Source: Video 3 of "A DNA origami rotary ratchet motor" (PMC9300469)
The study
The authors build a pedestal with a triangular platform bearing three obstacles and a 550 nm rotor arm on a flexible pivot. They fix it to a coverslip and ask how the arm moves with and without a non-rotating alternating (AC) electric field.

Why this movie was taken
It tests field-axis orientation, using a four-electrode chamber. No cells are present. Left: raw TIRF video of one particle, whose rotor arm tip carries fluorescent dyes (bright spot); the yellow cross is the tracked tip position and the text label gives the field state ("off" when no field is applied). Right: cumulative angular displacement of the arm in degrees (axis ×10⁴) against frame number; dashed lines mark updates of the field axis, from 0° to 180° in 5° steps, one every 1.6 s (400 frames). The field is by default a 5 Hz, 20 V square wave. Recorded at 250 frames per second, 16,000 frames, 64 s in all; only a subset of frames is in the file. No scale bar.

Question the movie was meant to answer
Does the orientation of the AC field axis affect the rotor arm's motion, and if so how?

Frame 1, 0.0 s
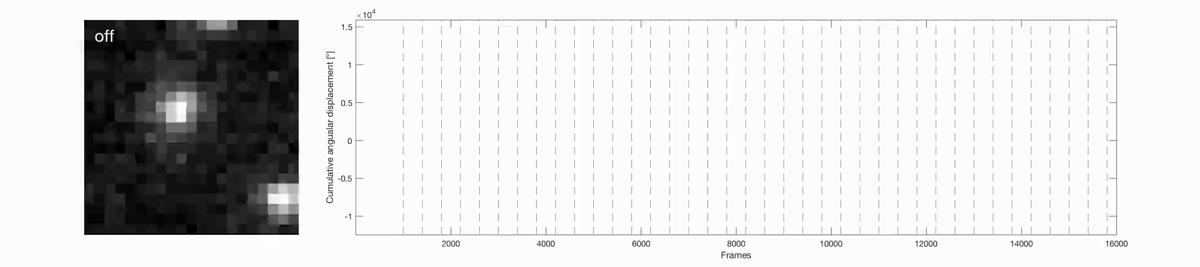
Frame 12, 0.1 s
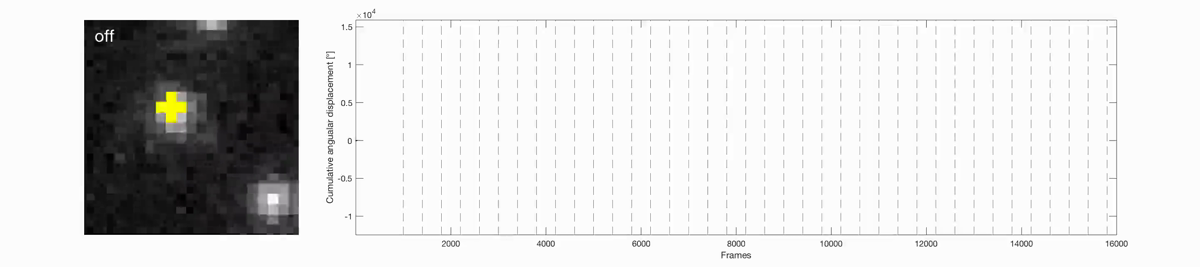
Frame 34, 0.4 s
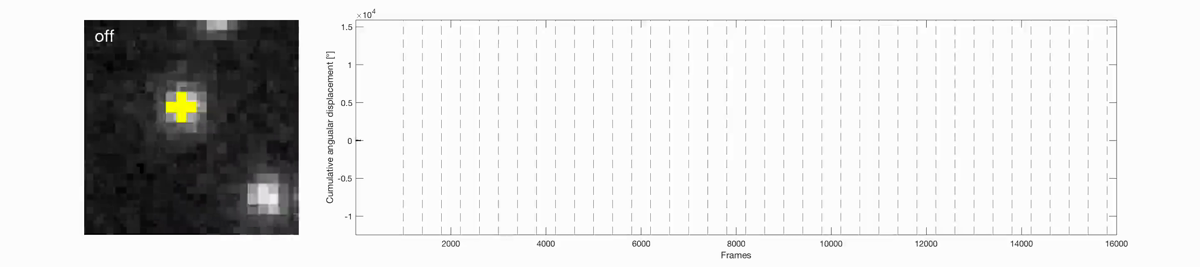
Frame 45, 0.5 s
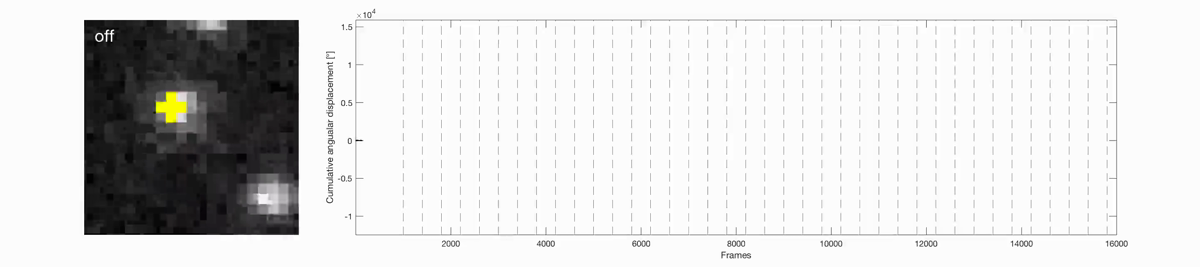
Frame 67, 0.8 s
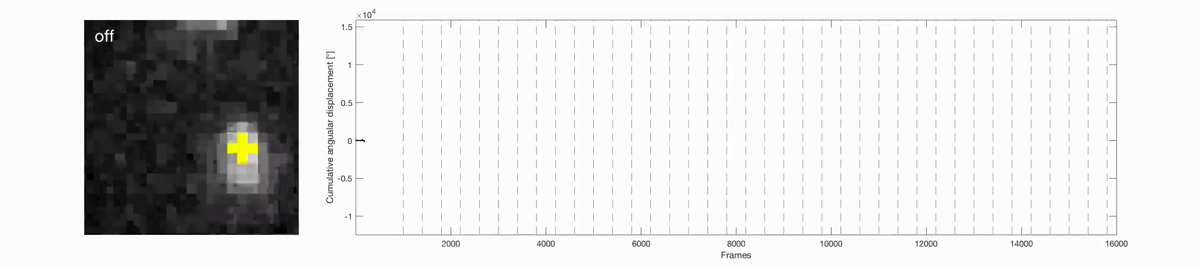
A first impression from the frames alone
The line joining the two undriven dwell sites may predict one of the axes at which the motor stalls. With the field off, the tip alternates between two sites on roughly opposite sides of the centre of its driven positions. My rough estimate puts the line joining them about 35–40° from the image horizontal, which is about 36° or 144° depending on the sign convention. The balanced axes are near 50° and 148°. In a two-well ratchet, bias should vanish when the field is parallel or perpendicular to the wells, so the undriven positions could predict the driven phase without fitting. Only about three hops were seen and the camera-to-electrode angle is unknown, so chance agreement is quite possible.

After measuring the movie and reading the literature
Resting positions predict a DNA motor's stall directions
In 2 of 2 DNA rotors that could be tested, the line along which the arm rests without a field predicted, within about 10°, the field direction that stalls it; the authors' model already implies this and a 2024 paper measured it on hundreds of related rotors.

First, what is missing: the proposed test across many calibrated rotors cannot be run here. Only two movies rotate the field axis, and each has about 4 s of undriven data at the start. In both (2 of 2), where the arm rests without a field predicts which field direction stalls it.

In Video 3 the undriven arm alternates between two sites, with three switches. Their twofold axis is 141±6° counter-clockwise from image horizontal. The speed follows a sine of twice the field angle, with zeros near 51° and 149°.

The camera-to-electrode angle, unknown to the first reader, is in the movie. Part of the arm's distribution turns with the field, and places the 0° field at 95.5±3° in Video 3 and 93±4° in Video 4: image vertical, as Fig. 3c draws it. The wells then predict stalls at 45±6° and 130±7°. Observed: 55±2° and 132±2°. To avoid circularity I swapped the calibrations between movies: turning sign was right in 35 of 37 and 36 of 37 steps. A Langevin simulation recovered the true calibration at movie-like field strength, and misses of 10° or less were usual (95% of runs with opposite wells, 72% with unequal ones). The arm stays ordered at the parallel stall and spreads out at the perpendicular one.

A sign-only test passes in 3 of 3 fixed-axis movies. It is weaker: in simulation the rule holds 20 of 20 with a strong field but fails with a weak one, and Video 1's shift is only about two standard errors.

Against the reading: Video 3's perpendicular stall is 12–14° from prediction; its sites are 152° apart; both rotors' wells lie near 45° to the electrodes, so matching modulo 90° is less telling, and the parallel assignment rests on the measured sense of the field-following part. The unequal-well geometry simulated shifts the stall the opposite way to the measured offset, so I do not claim it.

Seen: the angles, signs and ordering. Inferred: a tilting ratchet with two dominant wells (about 90%). Untested: what makes the wells, and motors beyond these.

The paper states and simulates the rule, and shows dominant dwell sites. In what I could read it never compares measured wells with measured stalls. Rothfischer et al. 2024 did so for a related rotor: speed proportional to sin 2alpha, zeros at 0 and ±90°, hundreds of structures. What is left is a two-rotor, within-rotor check on the obstacle-bearing motor.

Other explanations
1. Chance: 1–5% on the two stall axes. The 74 step signs are not independent evidence, because each rotor has one phase. About 0.05.
2. Too few undriven frames: off and driven static axes agree in both movies (141.2 vs 140.5°; 43.5 vs 41.3°). The driven axis is not independent of stalling, so this only supports. About 0.05.
3. Circular calibration: tested. Swapping calibrations between movies, or simply using Fig. 3c's vertical 0°, gives 35–36 of 37, and simulation shows no bias at realistic strength. Below 0.03.
4. Reversed field sense in the image (Fig. 3c draws arrows turning clockwise): it swaps parallel and perpendicular and would still roughly fit modulo 90°, because both wells lie near 45° to the electrodes. It is disfavoured by the +phi/-phi ratio of about 4–5 (-phi in Video 3 is 0.077, just over its 0.074 shuffle level) and by high order at the stall called parallel. About 0.05.
5. Tracking loss or bleaching: speed is a full sine (R2 0.84, 0.87) and recovers after each stall. Rejected.

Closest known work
PMC11066961 (Rothfischer et al., Nano Lett. 2024), opened, checks. Same: undriven positions give each rotor's two wells; the well-field mismatch alpha is computed per rotor; speed follows sin 2alpha, zero at 0 and ±90°, fastest at ±45°, 170–400 structures per measurement; same turning sense. Differs: a base-plate rotor without designed obstacles, and alpha varied between randomly oriented rotors under one fixed field. Left as new here: turning the field on the same rotor, in the obstacle-bearing motor, n=2.
PMC9300469 (source), opened: same device and model, not this per-particle test.
PMC4788491 (2016 rotary apparatus with docking dwells), abstract only, a check.

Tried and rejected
Rotation sense from kept frames 108 ms apart is too aliased (mean sine 0.08±0.05 rising, -0.02±0.05 falling in Video 3; 0.06±0.05 and -0.03±0.05 in Video 4); sense rests on captions and on the axis-shift control in Videos 3 and 4 (+26.6/-14.2°, +8.5/-12.4°). Mean axis shift near the perpendicular field in Video 3 (-51°) is meaningless at order 0.09. First trace digitisation lost columns and was redone. A weak-field simulation gave too small a field moment (0.04–0.10 against 0.20–0.29 measured) and poor calibration; stronger field used in a check. Off-end samples: 2 in Video 3, 7 in Video 4 (49.8°). Video 1's off order is low (0.25) and Video 2's 0.35, with several peaks. Video 7's driven axis (about 165°) implies another field direction than near-vertical, so only its sign was used. Border-cut neighbours were not used.

